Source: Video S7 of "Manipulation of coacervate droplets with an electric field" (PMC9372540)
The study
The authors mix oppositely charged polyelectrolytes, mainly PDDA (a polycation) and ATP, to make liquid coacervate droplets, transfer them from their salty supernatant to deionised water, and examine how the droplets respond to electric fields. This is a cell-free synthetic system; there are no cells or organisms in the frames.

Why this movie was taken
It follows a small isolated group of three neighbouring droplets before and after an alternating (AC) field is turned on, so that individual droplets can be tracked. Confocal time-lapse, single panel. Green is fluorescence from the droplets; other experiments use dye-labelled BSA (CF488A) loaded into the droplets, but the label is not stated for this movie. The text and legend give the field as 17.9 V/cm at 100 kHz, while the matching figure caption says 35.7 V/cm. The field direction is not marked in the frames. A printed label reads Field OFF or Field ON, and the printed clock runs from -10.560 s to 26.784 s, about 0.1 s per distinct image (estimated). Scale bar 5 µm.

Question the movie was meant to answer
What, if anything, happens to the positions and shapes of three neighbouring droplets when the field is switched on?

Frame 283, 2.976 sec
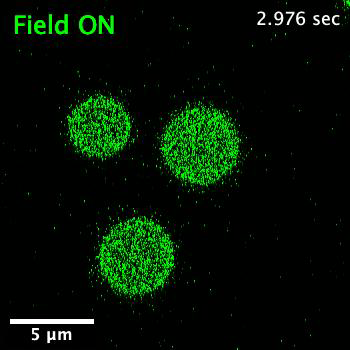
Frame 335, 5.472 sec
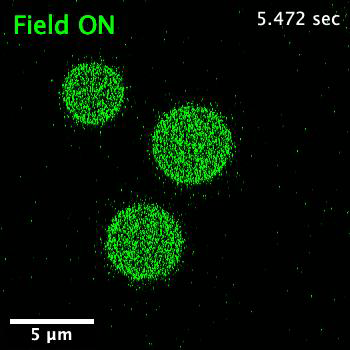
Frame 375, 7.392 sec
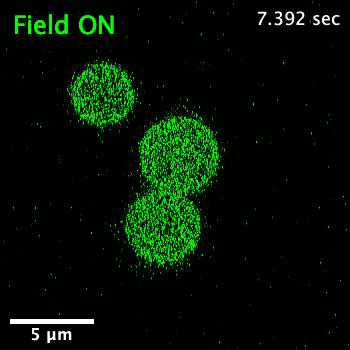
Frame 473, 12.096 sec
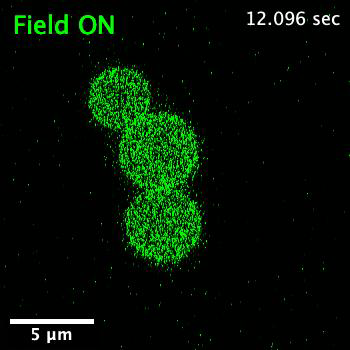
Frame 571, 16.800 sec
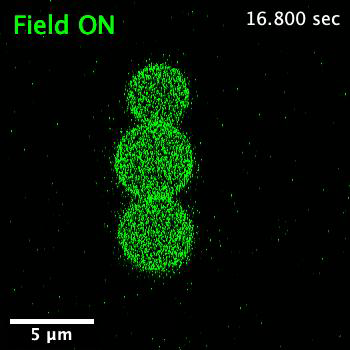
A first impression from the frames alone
Approach speed and joint flexing give a similar dipole strength, and it fits the higher quoted field better. Two independent readings can be compared. First, from about 3 to 6.5 s the larger pair closes at roughly 0.4-1 µm/s at centre distances of about 7.5 to 5.5 µm (my reading of the sheets). With a point-dipole drift law and the near-floor diffusivity implied by the field-off wandering (about 0.035-0.05 µm²/s), this gives a coupling of roughly 3000-4000 kT·µm³. Second, the bend plateau of about 6° in the notes, treated as thermal motion in a dipole well, gives roughly 3000-6000 kT·µm³. The agreement within about twofold suggests that one polarisation energy sets both capture and chain stiffness, without adhesion. For perfectly polarisable 4.6 µm droplets in water, I estimate at most about 1000 kT·µm³ at 17.9 V/cm rms and about 4000 at 35.7 V/cm rms, so the motion leans toward the figure-caption value. The two values differ twofold, which could be amplitude versus peak-to-peak. The calculation neglects wall images, near-contact multipoles and lubrication, so it may be off by more than twofold.

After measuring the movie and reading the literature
Droplet pull and chain wobble: similar strength
In one movie of three tiny charged-polymer droplets, how fast two of them are pulled together by an alternating field and how much the finished chain wobbles fit a similar electric attraction, which is easier to explain with the 35.7 V/cm given in the figure caption than with the 17.9 V/cm given in the text, but only if the droplet radius is close to 2.15 µm.

Three tests this claim needs could not be run: recorded voltage, a voltage series, and an independent droplet radius. What follows rests on one movie, one chain and two captures.

Three liquid polymer droplets wander freely, then join into a chain once an alternating field is on. The first reader proposed that capture speed and chain wobble report one electrical attraction, and that it suits the caption's 35.7 V/cm better than the text's 17.9.

I tracked every image. The larger pair closes from 7.4 to 4.3 µm between 3.3 and 7.4 s, as the authors plot in Fig. S14. Read against the droplets' field-off diffusion, the approach gives a coupling of 4283±862 kT·µm³. Field-off control gives 2488±1977, consistent with none but noisy; its last 5 s reach 6286±3406. The small droplet's later capture gives a weaker, barely significant value, roughly 1600-2600±1400. The chain's bend has an SD of 4.4°, which matched simulations place at about 4000-7000, loosely 2500-9000. So similar strengths are seen, within broad errors.

The field argument is an inference. At radius 2.15 µm, point dipoles allow at most about 670 kT·µm³ at 17.9 V/cm and 2680 at 35.7; first capture in time happened in 0 of 400 runs at the former and 12% at the latter. Adding mutual polarisation (conductor or permittivity ratio 40), it happened in 0.3-1% of runs at 17.9 and 18-29% at 35.7; the second capture in 11-14% and 72-86%. The 0-7 s fit gives 33-37 V/cm, but the 3.4-6.5 s window gives 43-47, above both quoted values. Flex does not choose the field: conductors need about 25 V/cm, conflicting with their approach value, while ratio 40 fits both readings near 36.

Radius is the weak point. Contact spacing and the bright rim support 2.15 µm, but at the half-intensity radius, 2.39 µm, the conductor fit falls to 19 V/cm and 17.9 V/cm gives first capture in 4-8% of runs. I put the higher field at about 70%.

Other movies cannot repeat the fit (0 of 3); S6 shows chains coming apart field-off. The source paper already attributes capture to dipoles and undulation to heat, and gives the formula, but I found no fitted strength. The quoted fields are 10 and 20 V across its 5.6 mm gap, which an amplitude versus peak-to-peak mix-up would explain. The nearest other paper, PMC4555105, uses the same model on solid colloids. This is known physics with a probable caption clue.

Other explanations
(1) Field really 17.9 V/cm and radius nearer 2.39 µm (flattening on contact). For: half-intensity radii sum to 4.78 µm against 4.30 µm contact; conductor fit 19.1 V/cm; first capture 4-8% and second 46-58% of runs. Against: the fluorescent rim peaks near 2.1-2.2 µm and the neck resembles two blurred touching spheres. About 20%.
(2) 17.9 V/cm, radius 2.15, lucky capture: 0-1.0% of runs for the first capture. Under 3%.
(3) Attraction beyond a passive sphere at 17.9 V/cm (ion layer or field-driven flow): not excluded, no tracer flow here; the authors argue ion effects are weak at high frequency. About 7%.
(4) Joint stiffness set by adhesion or a neck: joints flex and roll; in S6 components rise 40 to 422 after switch-off, but that is a different experiment with a slow frame rate. About 5%.
(5) Agreement of approach and flex is a coincidence of the point-dipole model: partly true. Conductor: flex suits about 25 V/cm, and at 35.7 a bend SD as large as 4.4° is exceeded in about 0% of runs (P of being at or below =1.00), so approach (33) and flex conflict. Ratio 40: flex (about 36) and approach (37) agree. Point dipole at the 35.7 maximum is too floppy (only 7% of runs as stiff as seen). The lower joint is stiffer than most models at 35.7 (P 4-20% at radius 2.15).
(6) Tracking noise, drift, repeated frames: rejected.

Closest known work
PMC9372540 (source, opened): same movie, dipole theory and tracks (S14); left as new is only a fitted coupling, its comparison with chain flex, and the field check.
PMC4555105 (opened), nearest other paper: confocal study of Brownian colloids chaining in an AC field at calculated dipolar strength near 1; same point-dipole model, but solid PMMA in oil, and strength comes from the applied field, not from trajectories.
PMC4451792 (opened): dipole moments of two microparticles inferred from their Brownian motion; same principle, but magnetic beads in optical tweezers.
PMC4756681 (title and abstract only): coacervate droplets in electric fields, on vacuoles and fusion.
Eight searches found no coupling fit for coacervate droplets; they cover open titles and abstracts only.

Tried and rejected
Flex as an independent field gauge: rejected, the polarisation model shifts the answer from about 25 to over 36 V/cm. Half-intensity radius as the true radius: disfavoured, not excluded. 7.6-11.5 s with all three droplets: invalid, the touching pair's contact force cancels attraction (62±164); redone with the small droplet alone. Fig. 4C's offset as late field onset: S14 puts field-on at the movie's zero, and starting at 3.4 s does not rescue K=672 (0 of 400). E² scaling: no data.

